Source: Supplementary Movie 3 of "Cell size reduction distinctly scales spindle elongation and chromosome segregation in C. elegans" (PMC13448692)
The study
The authors film living C. elegans embryos by lattice light-sheet fluorescence microscopy, track spindle poles and chromosomes in each cell, and ask whether spindle and chromosome movements in mitosis depend on cell size or on developmental stage. They compare wild-type embryos with embryos made larger or smaller by RNAi.

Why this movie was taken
It is the example of the small-embryo condition, ani-2(RNAi) by feeding, filmed from the 2-cell stage without compression at 20 °C. Magenta: chromosomes (mCherry::histone) and cell membrane (mKate2::PH domain), in the same colour. Green: centrosomes (GFP::γ-tubulin). Both panels show the same embryo: upper, a two-dimensional view meant to make the weak chromosome signal visible; lower, maximum Z-projection. Stacks of 80 planes were acquired every 10.3 s; the printed clock runs from 00:00:00 to 02:51:29 over 252 frames, so frames in this file are probably about 41 s apart. Scale bar 10 µm.

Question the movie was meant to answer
In an embryo made small by ani-2(RNAi), how do cell size, centrosome positions and chromosomes change over successive divisions?

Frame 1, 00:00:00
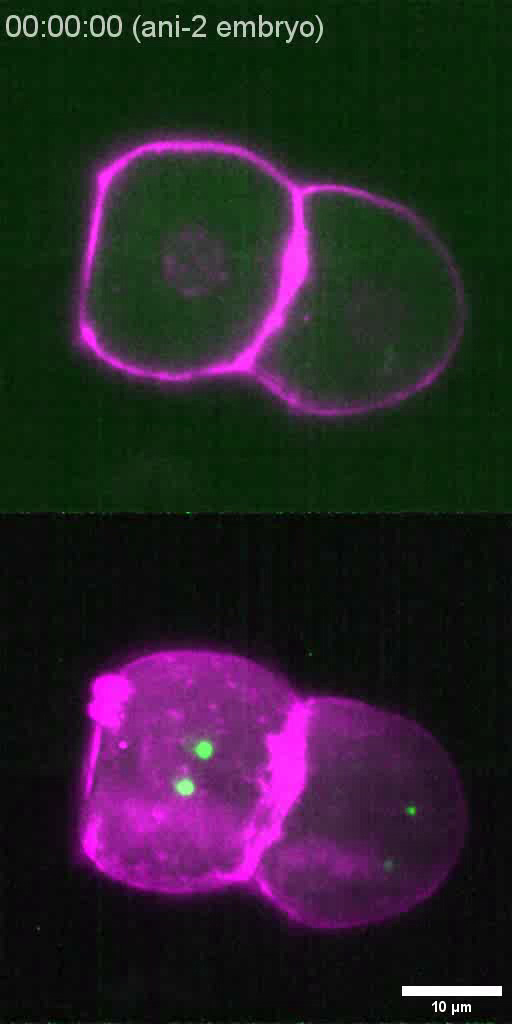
This is a two-cell *C. elegans* embryo: the larger anterior cell, AB, bears the bright polar-body material at its outer end, and the smaller posterior cell, P1, is the germline founder. ANI-2, an anillin-family protein, stabilises the bridges linking developing oocytes to the gonad's shared cytoplasm, so its depletion yields undersized eggs. This embryo is about 40 µm long in this view, against roughly 50 µm for a typical wild type. In each cell, paired centrosomes recruit γ-tubulin, nucleate microtubules and build the spindle that separates the chromosomes. Successive cleavages shrink cells without growth, so size and stage normally change together; starting small helps pull them apart.

Both cells have already duplicated and separated their centrosomes, but AB is further towards mitosis. Its two γ-tubulin foci are large and bright, indicating centrosome maturation, and its round nucleus contains clumpy histone signal, consistent with prophase condensation. The foci overlie the nucleus in projection, so their true spacing is probably greater than the apparent 4 µm. P1's foci are smaller and dimmer, on the posterior side of a faint nucleus, although depth may weaken one. The lag fits the known asynchrony, in which AB divides before P1, so that timing difference seems preserved here.

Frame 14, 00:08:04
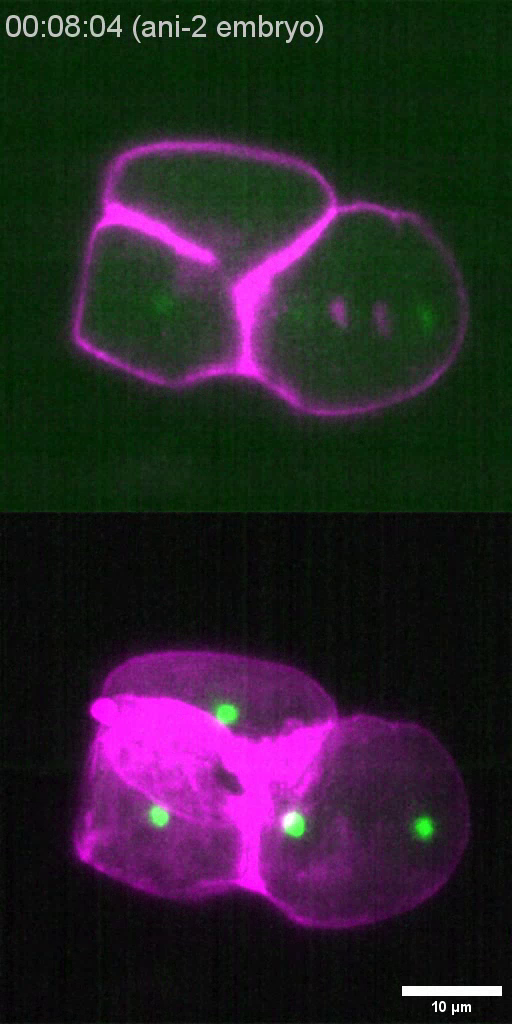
AB has passed through mitosis and almost completed cytokinesis, while P1 follows and is now in anaphase. AB's chromatin resolved into condensed clumps, gathered compactly by 00:05:19, and its poles spread across the embryo's long axis. The polar bodies part at 00:06:00: one stays at AB's outer end, while the other is carried inward over AB's surface to the place where a furrow is cutting in by 00:06:41, probably by cortex flowing towards the ring. The actomyosin ring has since narrowed to a small opening near P1, so closure is off-centre; in intact wild-type embryos this asymmetry in AB needs contact with P1 (PMC10709429). AB's γ-tubulin foci are now shrinking, consistent with pericentriolar material being disassembled at mitotic exit.

P1's centrosome pair turned from transverse to the anterior-posterior axis between 00:00:30 and 00:01:53, as expected from cortical dynein pulling on astral microtubules. Its foci then grew, a plate formed by 00:06:41, and separated chromatids are now about 4 µm apart. Its pole spacing lengthened from roughly 11 to 13 µm, indicating spindle elongation. AB's lead is under three minutes, close to the two or so known in wild type.

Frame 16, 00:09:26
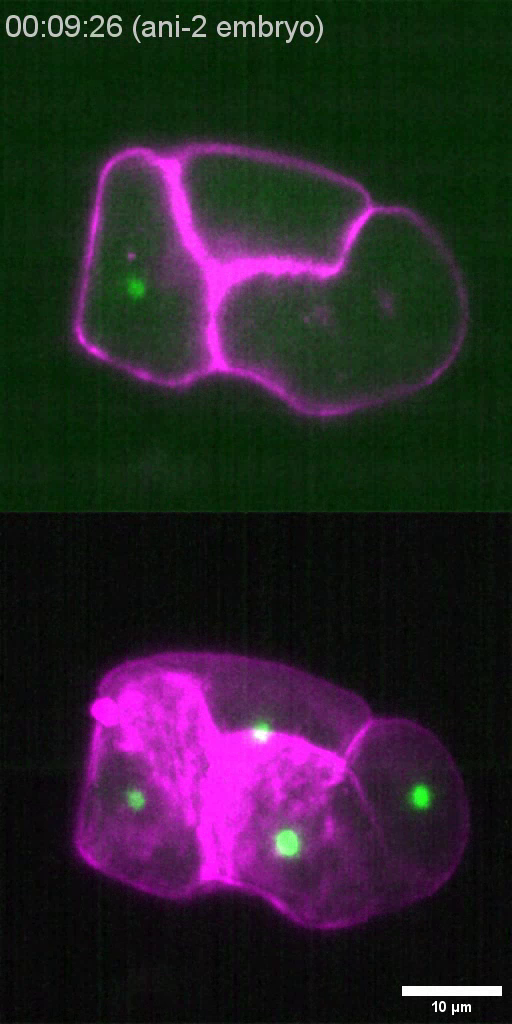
AB finishes dividing into ABa and ABp, and P1 moves from anaphase into cytokinesis. AB's remaining opening is closed by 00:08:45, and its daughters then skew: ABp slides posteriorly over P1, ABa settles at the anterior end, and the line joining their centrosomes swings from steeply oblique towards the long axis. In wild type this skew, in which confinement by the eggshell plays a part, makes the dorsal-ventral axis visible; the same is probably happening here. ABa's γ-tubulin focus dims further, in keeping with continued pericentriolar disassembly.

P1's chromatids are now about 6.5 µm apart, with most of that gain made by 00:08:45, while its poles reach about 14 µm. The spindle also tilts, its posterior pole swinging towards ABp's side. By 00:09:26 a one-sided furrow has entered beside ABp, whose corner occupies the cleft. It is marking off a larger EMS from a smaller P2, so the unequal germline division appears preserved. The fading chromatin may reflect decondensation or movement out of plane.

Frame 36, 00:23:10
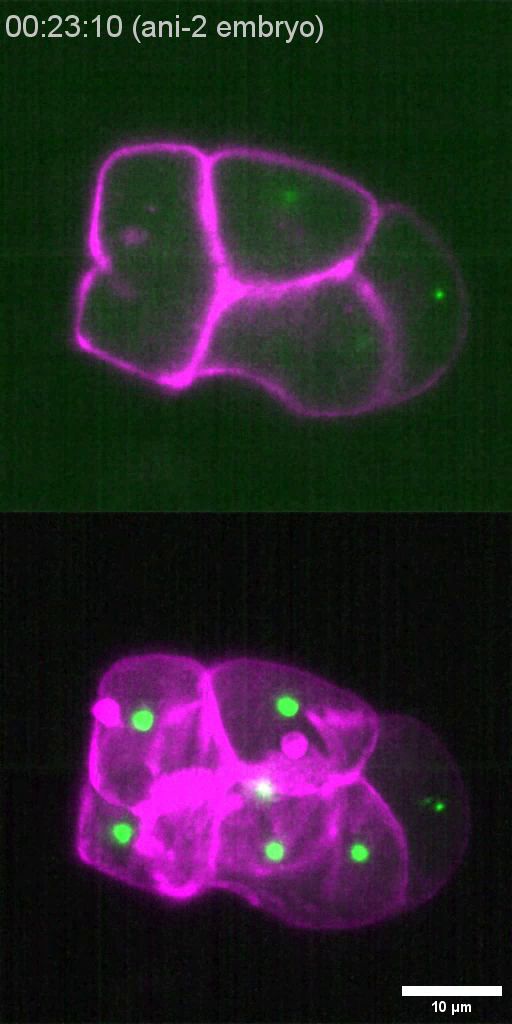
P1 completes its division into EMS and P2, and the AB daughters then return to mitosis ahead of them. ABa's centrosome is already a doublet at 00:11:30; by 00:14:14 both AB cells have separated pairs, which then gain γ-tubulin as mitosis approaches. Both cells round up by 00:18:22. ABa has a plate at 00:21:06, about 16 minutes after AB's compact stage, and now furrows between its separating chromatids. Its pole spacing rises from roughly 8 to 11.5 µm in about two minutes, consistent with anaphase elongation. ABp's poles also spread, though its spindle's tilt probably hides part of that length.

EMS follows: its foci grow and reach about 8.5 µm apart along the anterior-posterior axis. P2's remain tiny and close together, so the lineage-specific timing persists in this small embryo, probably through unequal inheritance of cell-cycle regulators. The round body that appears within ABp's outline from 00:17:40 is far brighter than ABa's chromosomes. It is probably the polar body that moved in with AB's furrow and has now been engulfed; AB-lineage cells normally engulf the second polar body (PMC11581207).

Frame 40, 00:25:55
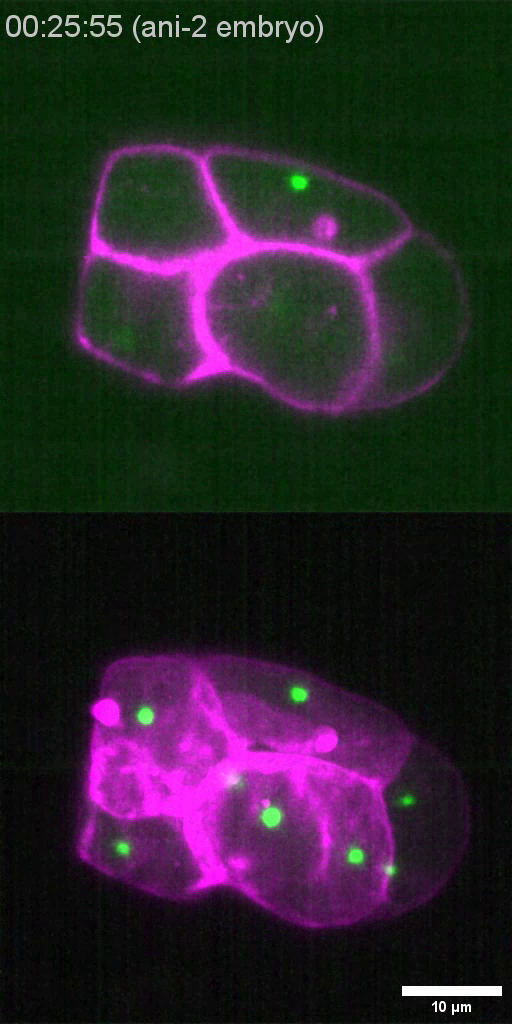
ABa finishes cytokinesis into ABal and ABar, again with a one-sided furrow: membrane entering at its anterior surface is short at 00:23:51, nearly across at 00:25:14 and closed at 00:25:55. Unequal contractility or contact with neighbouring cells could bias the ring this way. ABa's poles spread from about 11.5 to 13 µm as γ-tubulin foci shrink, consistent with pericentriolar disassembly. ABp divides alongside it on a tilted spindle. Its shallow pole and its deep, blurred pole move to about 11 µm apart in projection, and the ring opening seen between them shrinks from about 13 to 2 µm² between 00:24:32 and 00:25:14, and is almost closed by 00:25:55. The round body sits beside this ring, compact and bright-rimmed, supporting the polar-body reading.

EMS rounds up, filling its former concavity, probably through cortical tension and mitotic swelling; its poles remain about 9 µm apart. P2's centrosomes now separate steadily from 1.3 to 7 µm, ending transverse to the long axis near EMS. Dynein at the nuclear envelope and cortex probably drives this, and P2's still-small foci suggest it remains before metaphase.

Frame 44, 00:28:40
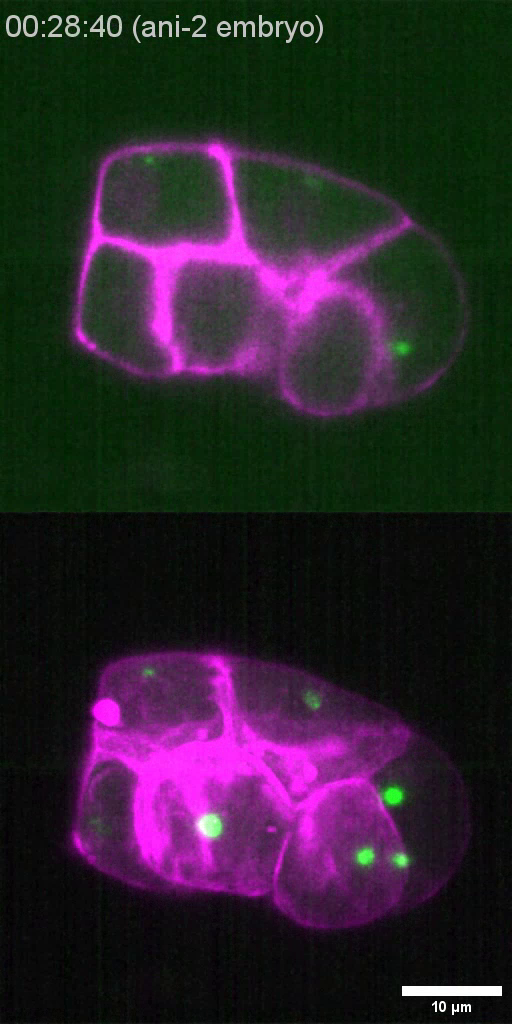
EMS enters anaphase and divides, producing MS anteriorly and E posteriorly. Its poles spread from about 9 to 12 µm by 00:26:36, then more slowly to nearly 16 µm. This is consistent with cortical dynein pulling the asters apart, although its chromatids are not resolved. EMS elongates and indents by 00:27:17; the actomyosin furrow cuts in from both the ABp-facing and ventral sides by 00:27:58, and by 00:28:40 membrane appears to separate the daughters. E looks smaller than MS, as in wild type, where P2's Wnt signal helps orient this division. The surface of the AB cells above follows into the cleft, apparently carrying the round body.

The AB lineage is returning to interphase: γ-tubulin foci shrink in an ABa daughter and in ABp's outer daughter, and faint, rounded histone patches suggest re-forming nuclei. ABp's ring opening has vanished by 00:27:17, so both AB daughters have now divided and the embryo has seven cells, although the membrane between the ABp daughters slopes through depth and is not cut cleanly here. P2's foci brighten while their spacing stays near 6.5–7 µm, so its centrosomes are now maturing after separation, as mitosis approaches.

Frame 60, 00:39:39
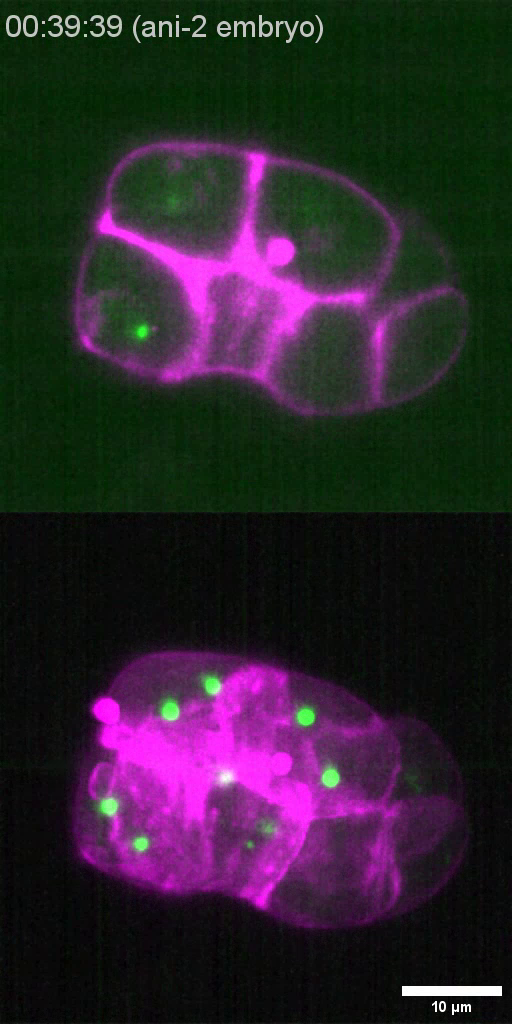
P2 completes its division, making this an eight-cell embryo, and the four AB granddaughters then enter mitosis together. P2's poles spread from about 7 µm at 00:30:43 to 11 µm at 00:34:09, when membrane already separates the daughters, so its anaphase begins about five minutes after that of EMS. By its contact with E, the ventral daughter is probably P3 and the dorsal one C. Their γ-tubulin foci then fade, as expected at mitotic exit.

The AB cells' tiny centrosome pairs separate by 00:34:09 and quickly accumulate γ-tubulin. Four pairs, one deep and blurred, match the four granddaughters. Pole spacing is about 5–6.5 µm, no shorter than the roughly 4.5–5.5 µm their mother cells showed before metaphase, so this early spacing does not yet track the halved cell size, though tilt limits the comparison. One ABp daughter has a histone patch midway between its poles, suggesting gathering chromosomes; its round body stays unchanged, fitting a polar body. These cells also round up, bulging over C and against MS, while MS and E remain probably in interphase.

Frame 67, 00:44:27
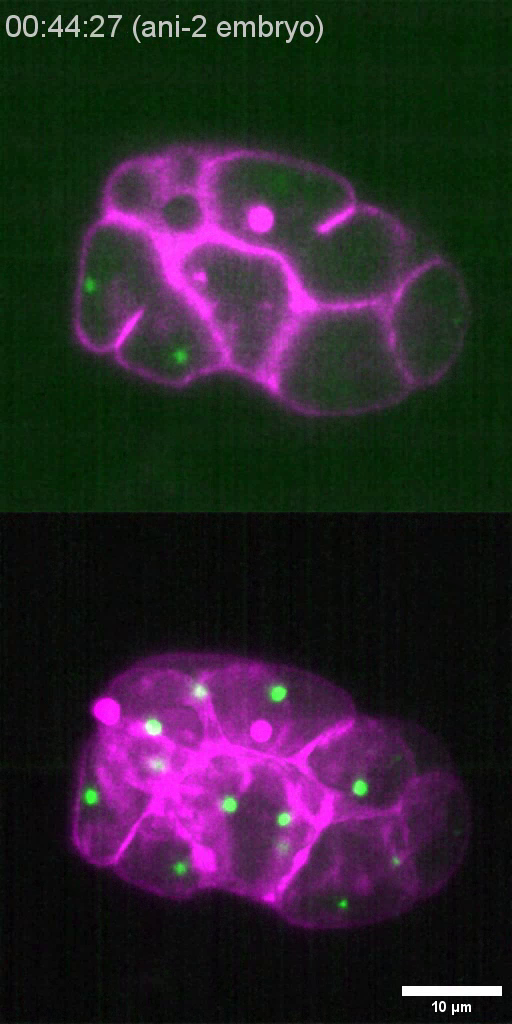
The four AB granddaughters pass together from metaphase into anaphase and begin cytokinesis, heading for the 12-cell stage. By 00:41:01 chromosomes in the three cells cut by this plane form narrow plates. Poles then separate fastest until about 00:43:05, as expected when sister cohesion is lost and midzone sliding and cortical pulling lengthen the spindle. The spindle of the visible ABp daughter grows from about 7.5 to 12.5 µm, and that of the ventral ABa daughter from about 7.5 to 11.5 µm. A blurred deep pair probably belongs to the other ABp daughter and also spreads. The dorsal ABa daughter's spindle does not lengthen in projection, so it probably tilts into depth.

One-sided furrows indent by 00:43:05 from these cells' free surfaces and are still incomplete, suggesting that cell contacts restrain the ring elsewhere.

MS's tiny centrosomes separate from under 3 to nearly 6 µm and gain γ-tubulin. E's smaller pair, already about 7 µm apart, remains dimmer, so both endomesodermal cells are now preparing for mitosis.

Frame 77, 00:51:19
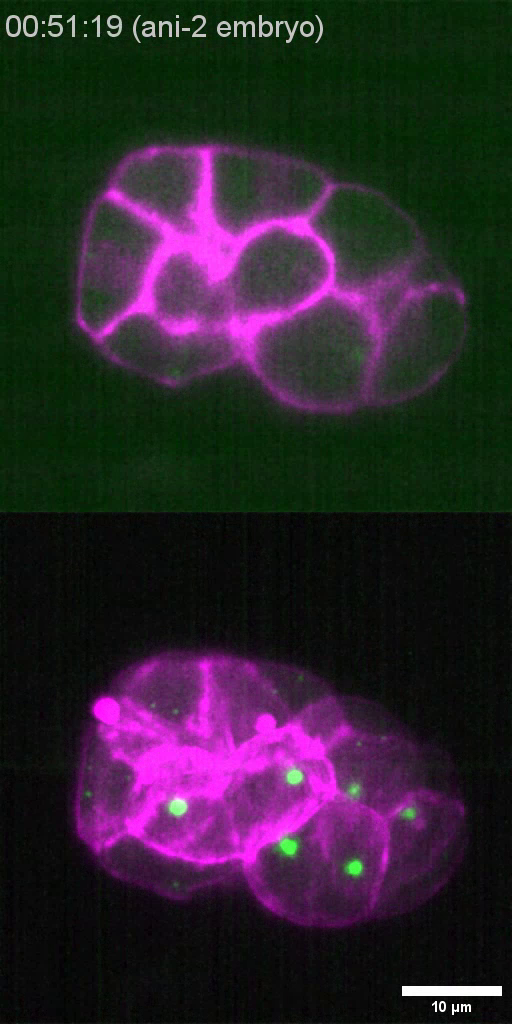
The AB lineage finishes its division, bringing the embryo to about 12 cells, and MS follows through anaphase into cytokinesis. Both furrows visible in the AB cells have crossed by 00:46:31. Their γ-tubulin foci then shrink to tiny points, with close pairs in some cells, and diffuse histone patches appear, consistent with pericentriolar disassembly and re-forming nuclei.

MS matures its centrosomes, holding them about 5–7 µm apart until 00:49:16. Its poles then spread rapidly from 7.4 to 12 µm in two minutes, indicating anaphase about seven minutes after the AB cells. By 00:51:19 MS is elongated and pinched, most clearly from its AB-facing side, beginning to form MSa and MSp.

E's foci brighten to match those of MS, but their spacing stays near 6–7 µm while E rounds up. E is therefore probably in prometaphase or metaphase, preserving the MS-before-E order. Two dimmer foci about 6 µm apart near C probably mark its next mitotic preparation.

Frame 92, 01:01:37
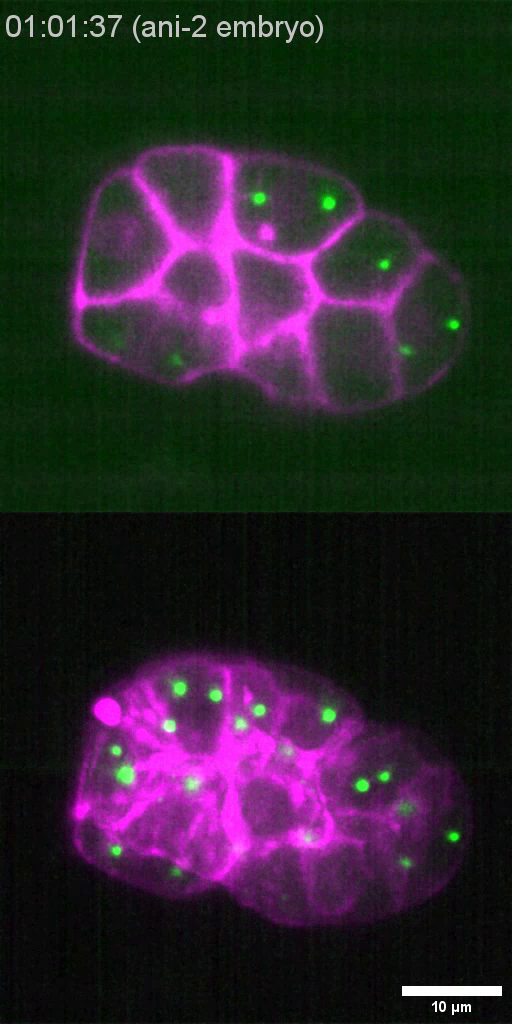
E and then C divide while all the AB cells prepare their next synchronous mitosis, so lineage order persists. MSa and MSp are fully walled off by 00:54:45, and their poles fade soon after. E's poles jump from about 7 to 10.5 µm by 00:52:42, indicating anaphase only two or three minutes after MS. They reach 12 µm as membrane separates Ea and Ep. C holds about 6 µm until 00:54:45, then reaches about 11 µm by 00:58:11. Its foci are now dim, suggesting mitotic exit at about 15 cells, although its furrow is unclear.

AB centrosomes emerge as tiny, separated pairs by 00:59:34 and enlarge within two minutes, consistent with rapid γ-tubulin recruitment before metaphase. In the ABp descendant holding the round body, the pair turns from transverse to nearly anterior-posterior and widens from about 5.3 to 7 µm, probably through cortical dynein pulling. The posterior-most cell, probably P3, separates its centrosomes more slowly, to about 5.5 µm.

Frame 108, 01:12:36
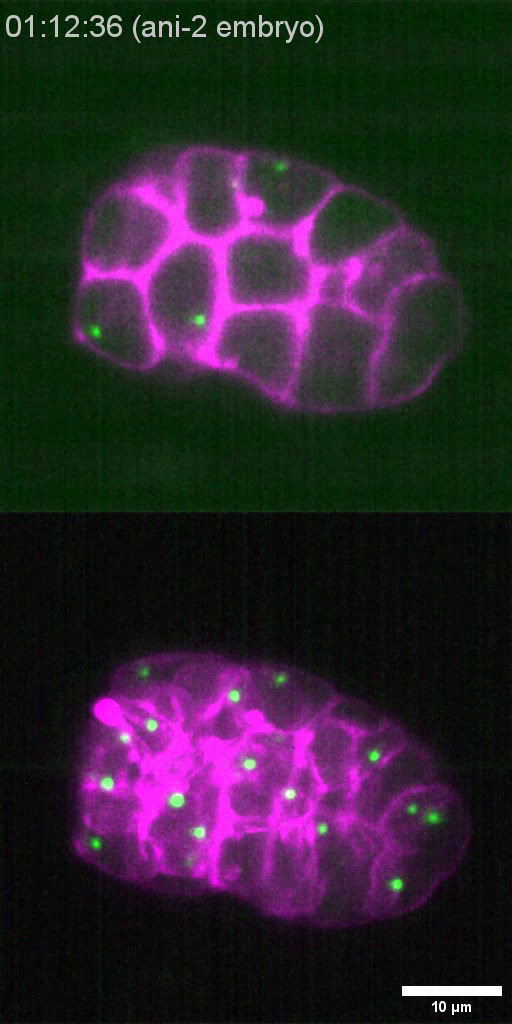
The AB cells carry out their fourth synchronous cleavage, taking the embryo towards about 23 cells. The ABp descendant holding the round body shows this best: its chromosomes form a plate across the pole axis by 01:05:03, and by 01:07:07 chromatids lie about 5.5 µm apart. Its poles meanwhile spread from 6.3 to 10 µm, then to about 11.5 µm, as anaphase forces pull the sisters apart. The mother's spindle went from about 7.5 to 12.5 µm, consistent with shortening as cells shrink. Plates are now roughly 24 minutes apart, against 20 last round, so cycles lengthen.

Again the furrow enters from the free surface, by 01:09:10, and has crossed by 01:12:36; the anterior daughter keeps the round body. The anterior-most cell shows its chromosomes as a disc, so its spindle points into depth.

Many AB centrosomes are shedding γ-tubulin; bright central foci may belong to MS daughters entering mitosis. P3 rounds up, and its poles widen from about 5.3 to 7.5 µm after 01:10:33, suggesting early anaphase.

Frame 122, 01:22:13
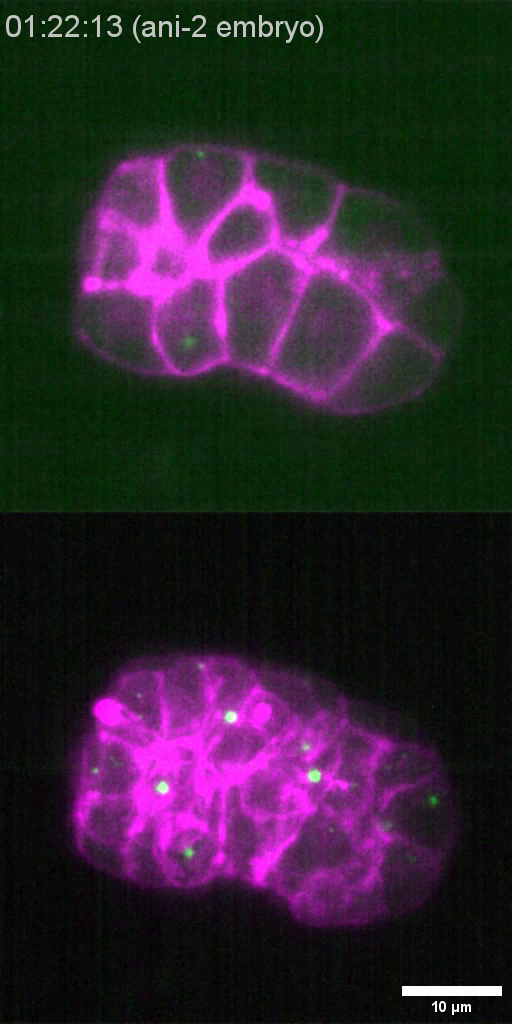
Two central cells, probably MSa and MSp, now carry out mitosis about ten minutes after the AB round, so the AB-before-MS order persists. The anterior one rounds up by 01:16:02, and its poles spread from about 5.5 to 7 µm by 01:17:25, when chromatin lies close to its ventral pole, indicating anaphase on a tilted spindle. Its neighbour follows within about two minutes: its poles hold at 6–6.5 µm, then jump to 9.5 µm by 01:18:47 and only creep to 10.3 µm afterwards. The anterior cell's profile then shrinks and narrows, consistent with cytokinesis.

P3 completes its division first, probably into P4 and D, for about 26 cells: its poles reach about 8 µm, a furrow enters from its free surface at 01:13:17, membrane separates the daughters by 01:14:39, and γ-tubulin is lost by 01:18:47 as they leave mitosis.

The AB cells regain diffuse nuclear histone, fitting interphase. Two large ventral cells, possibly Ea and Ep, do not divide; in wild type these gut precursors pause and ingress around this stage, but both still reach the surface here.

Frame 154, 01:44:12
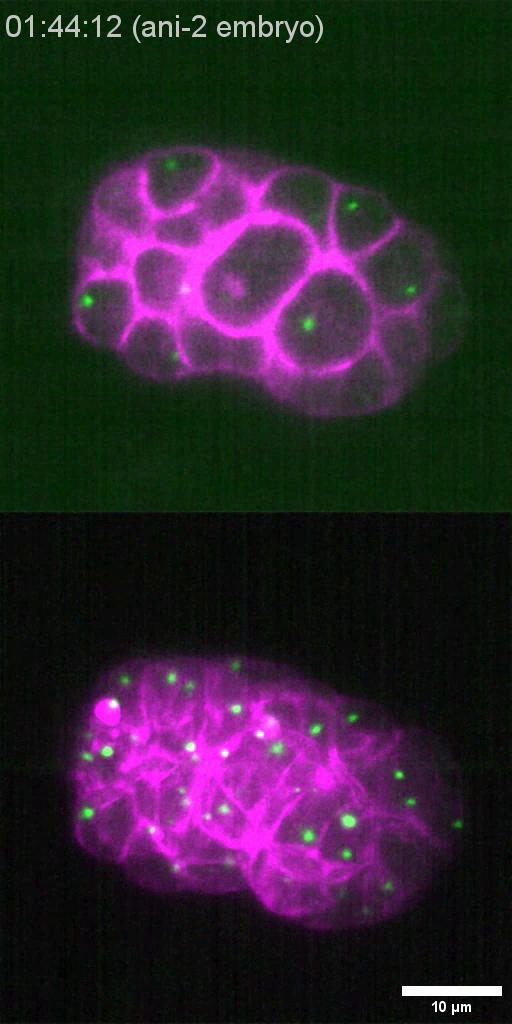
The two gut precursors, almost certainly Ea and Ep, leave the surface and enter the interior: gastrulation has begun in this undersized embryo. Ea's exposed ventral face is a narrow tip at 01:25:39 and gone by 01:29:46. Ep's broader face is covered more slowly, and by 01:44:12 neighbours lie beneath both. In wild type, which starts this at the 26-cell stage, myosin enriched on the exposed face constricts it (PMC10081768), probably the mechanism here too. The small profile dorsal to Ea flattens into a crescent, consistent with Ea pressing inwards.

Meanwhile two posterior cells, probably C's daughters, divide. One holds its poles near 6 µm, then spreads them from 6.6 to 10 µm between 01:28:24 and 01:30:27; its neighbour seems to follow within about three minutes. This is just over half an hour after C's own anaphase.

The AB cells then start their next round: centrosomes brighten from 01:33:12, and smaller dorsal profiles by 01:40:46 suggest division. That is just over 30 minutes after the last round, so cycles keep lengthening.

Only once inside do Ea and Ep round up and enter mitosis. Ep gains a strong γ-tubulin focus, while Ea's nucleus gives way to compact chromatin near one of two foci about 8 µm apart, suggesting anaphase with the sister set out of plane.

